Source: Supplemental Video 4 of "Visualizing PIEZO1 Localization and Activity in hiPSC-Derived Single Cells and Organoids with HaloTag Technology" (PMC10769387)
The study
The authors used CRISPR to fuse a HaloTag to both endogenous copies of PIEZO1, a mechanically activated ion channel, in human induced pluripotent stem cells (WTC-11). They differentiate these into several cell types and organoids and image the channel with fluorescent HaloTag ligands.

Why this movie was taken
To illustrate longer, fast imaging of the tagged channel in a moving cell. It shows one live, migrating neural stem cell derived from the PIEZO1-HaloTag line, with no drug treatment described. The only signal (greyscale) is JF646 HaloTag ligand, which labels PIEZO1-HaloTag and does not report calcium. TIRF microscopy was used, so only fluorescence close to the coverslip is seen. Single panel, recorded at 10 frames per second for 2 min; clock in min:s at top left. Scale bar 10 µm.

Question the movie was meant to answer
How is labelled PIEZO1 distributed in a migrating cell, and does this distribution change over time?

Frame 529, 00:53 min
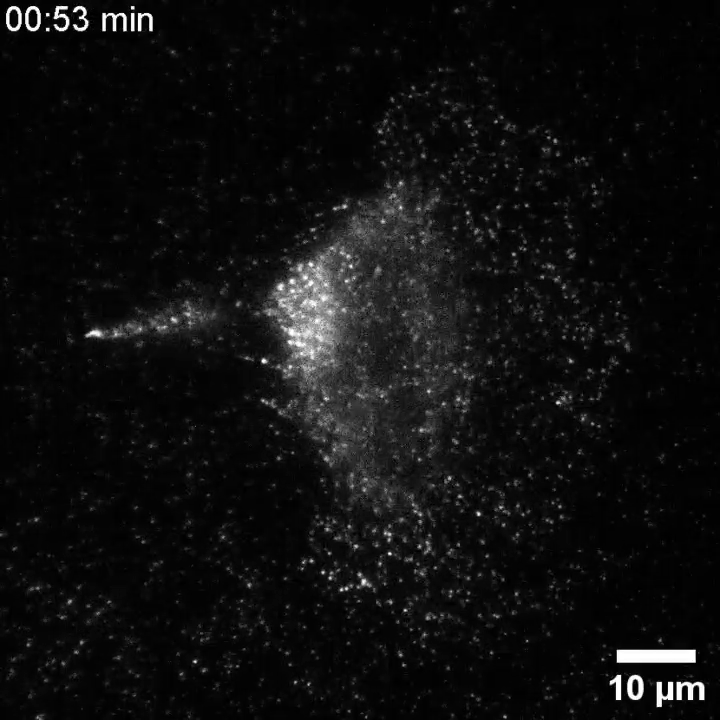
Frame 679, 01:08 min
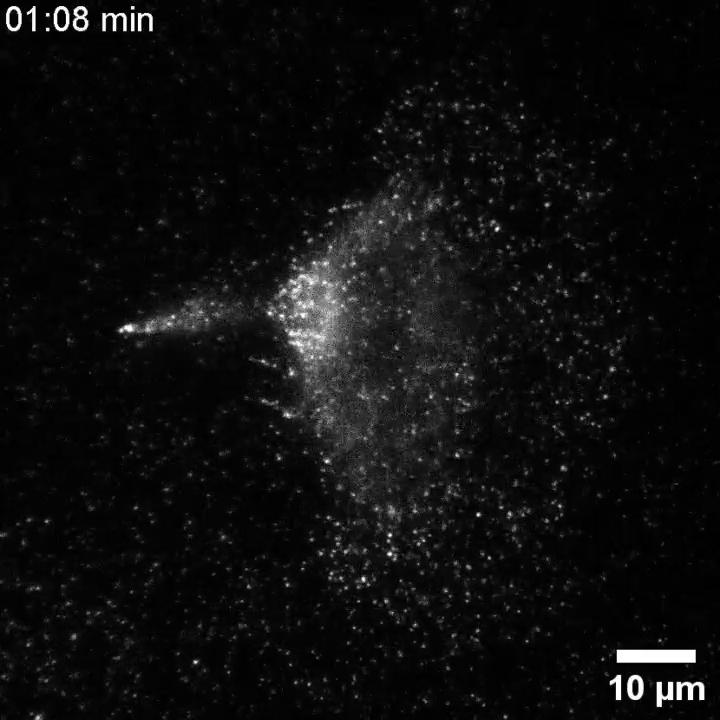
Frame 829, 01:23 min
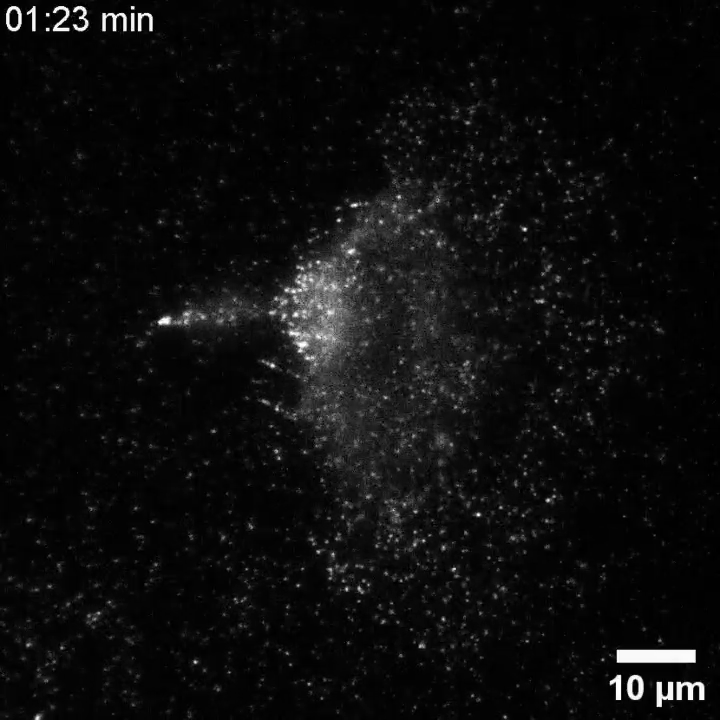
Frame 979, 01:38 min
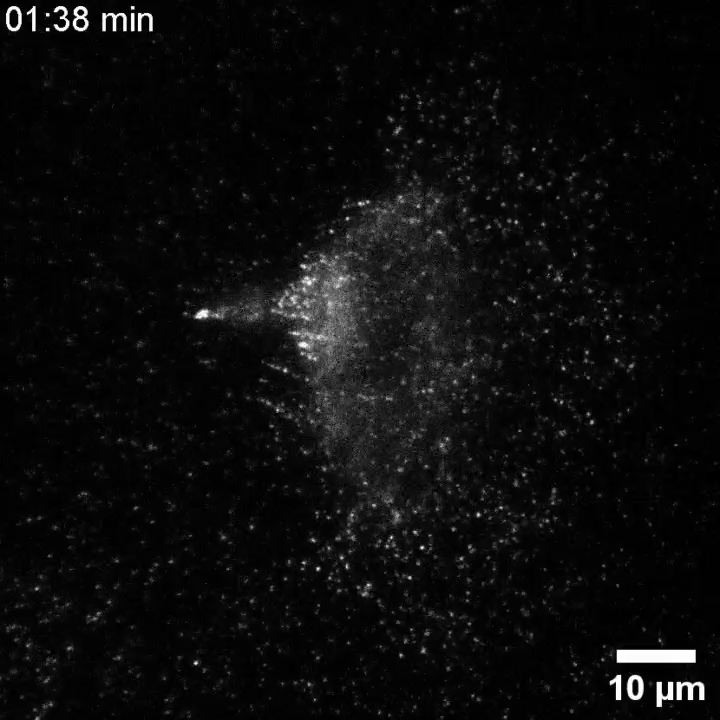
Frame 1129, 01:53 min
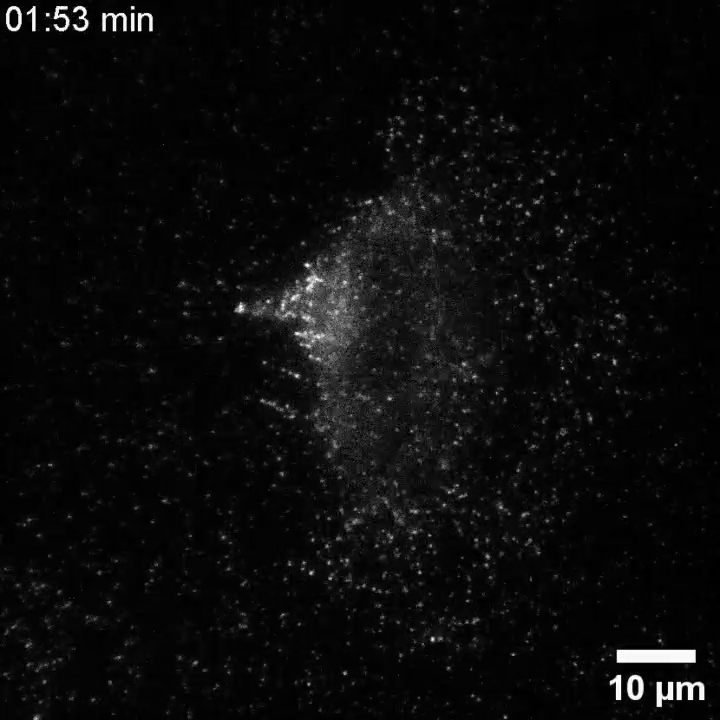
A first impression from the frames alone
PIEZO1 persists as discrete beads on very thin outward-curved membrane, where curvature sorting would predict depletion. Seen: as the flank withdraws, both thin strands keep several PIEZO1 spots (clearest in frames 582-719 and 924-1061), and the tail tip holds a strong focus. Established: PIEZO1 is a curved, dome-forming channel, and work in other cells reports its depletion from filopodia, attributed to membrane curvature. Retraction fibres have similar outward curvature. Inference: channels may be trapped by anchoring to adhesions or actin, sit in wider swellings, or be stranded faster than they can diffuse out. The streak sliding bodyward on the nearer fibre would then be delayed escape toward flatter membrane. The notes treat the beads only as markers of fibres and never raise this conflict. Channel density per membrane area is not measured.

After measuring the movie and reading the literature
PIEZO1 stays on two thin trailing strands
In one moving human neural stem cell, PIEZO1 spots stayed on both of the two thin strands examined at its withdrawing rear, instead of being almost absent as reported for similar thin protrusions, but the membrane was not labelled, so the strand width, the true channel density and the cause are untested.

The tests that would settle this could not be run: there is no membrane dye, electron microscopy or adhesion marker. What follows rests on two strands of one cell, chosen because they are visible in PIEZO1.

PIEZO1 is a dome-shaped channel reported to be almost absent from filopodia and pulled tethers (sorting 0.027), and proposed thereby to escape loss to retraction fibres (PMC9719557). Here a migrating neural stem cell withdraws its rear, and 2 of 2 examined strands carry PIEZO1 spots.

That observation holds. Each strand carries two to five spots. Line signal is 26-47, against a maximum of 20.7 in 1937 random off-cell strips at frame 961, where the strands give 33 and 39; the weakest strand values elsewhere clear that maximum only by about 1.3 times. Median width is 0.47-0.56 µm against 0.40 µm for single spots, with some segments up to 1.1 µm. Strand 2 keeps a focus throughout the two minutes, from frame 1. Strand 1 keeps one stationary bead for about 80 s, but its outer end and other beads move bodyward with the edge. The first reader's 'escaping' streak is therefore better read as strand contraction.

For density I could only ask what diameter would give parity: 0.20-0.61 µm against neighbouring rear, 1.1-3.2 µm against lamella, 0.10-0.31 µm against the brightest rear. At an assumed 0.3 µm, strands exceed the lamella, bracket the neighbouring rear (0.7-2.0), and lie at or below the brightest rear (0.3-1.0). The last figure goes against retention at full density: a few-fold depletion is allowed. Depletion of 30-40-fold is not, since it predicts at most 3.5.

Why the spots stay is untested. I favour stranding of rear membrane with slow diffusion: borrowed mobilities give 200-2000 s to leave 3 µm (inference). Anchoring would look the same. If the strands are about 0.3 µm wide, curvature sorting should be weak and there is little conflict at all.

Another neural stem cell, not migrating, shows single-file spots on thin processes, by eye; keratinocyte and endothelial movies do not test the point. BAPTA-ligand knockout cells are nearly dark, but in another cell type.

The source reports 'linear organization at the back' and outlines the spikes in Fig. 2C, without naming fibres or the conflict in the passages found, nor does its published version. The nearest opened paper, PMC9719557, already saw clusters on some tethers. What remains new is lasting PIEZO1 on these two strands.

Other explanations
1. Strands wide enough (radius about 0.15 µm or more) that curvature sorting is weak: about 25% as main cause. For: optical width allows it, some segments are 0.6-1.1 µm, and the reported 87% depletion is for radii of 25-75 nm. Against: nothing direct. This would remove most of the conflict. 
2. Anchoring to adhesions or actin: about 12% as main cause, compatible with stranding. For: lasting focus on strand 2 and a stationary bead on strand 1. Against: no marker; an immobile population exists anyway. 
3. Background dye or debris: under 5%. For: off-cell spots are common at lower left (0.12-0.16 per µm², against 0.22-0.26 in the lamella; 0.05 elsewhere), so spot counts are unreliable. Against: line signal exceeds every random strip, beads move with the edge, knockout is nearly dark (different ligand and cell type). 
4. Strong (30-40-fold) depletion with a few leftovers: under 5% for these two strands, since matching the signal needs membrane micrometres wide. Strong depletion in unseen fibres is untested. 
5. Vesicles inside the strands or migrasome-like swellings: not separable here.

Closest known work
Nearest opened: PMC9719557 (passages). Same: PIEZO1 on thin protrusions, including endogenous Piezo1-tdTomato in MEFs. It reports sorting of 0.027 in filopodia and says curvature sensing may 'avoid losing Piezo1 to retraction fibers (e.g., Fig. S4b)'. Differs: HeLa/HEK/MEF, with a membrane reference, filopodia and pulled tethers; Fig. S4b not seen. It also notes clusters of Piezo1 on some tethers, so occasional PIEZO1 on thin tubes is already known. What is left as new: lasting PIEZO1 spots on two retraction-fibre-like strands of a migrating neural stem cell, with a rough bound against 30-40-fold depletion. 
PMC8577841: rear/wound-edge enrichment in keratinocytes; no fibre passage found. PMC12820997: mobile and immobile endogenous PIEZO1; no fibre passage found. PMC10741634: front-polarised clusters in myoblasts. PMC12217361: published version of the source. PMC7930019 (search abstract only): Piezo1 plaques at extrusion edges with focal adhesions.

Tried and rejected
Chance rows of background spots: rejected by random strips at one time point. Drift, repeated frames, clipped black level: rejected. Spot counts as density: abandoned because off-cell spots are common. Automatic tail-tip detection after 60 s latched onto off-cell spots; not used. Greedy bead tracking merged beads and hit the kymograph limit; replaced by per-time peak lists. The 'streak escaping bodyward' as diffusion: not supported, since strand 1 itself contracts. A true membrane ratio is impossible from one channel.

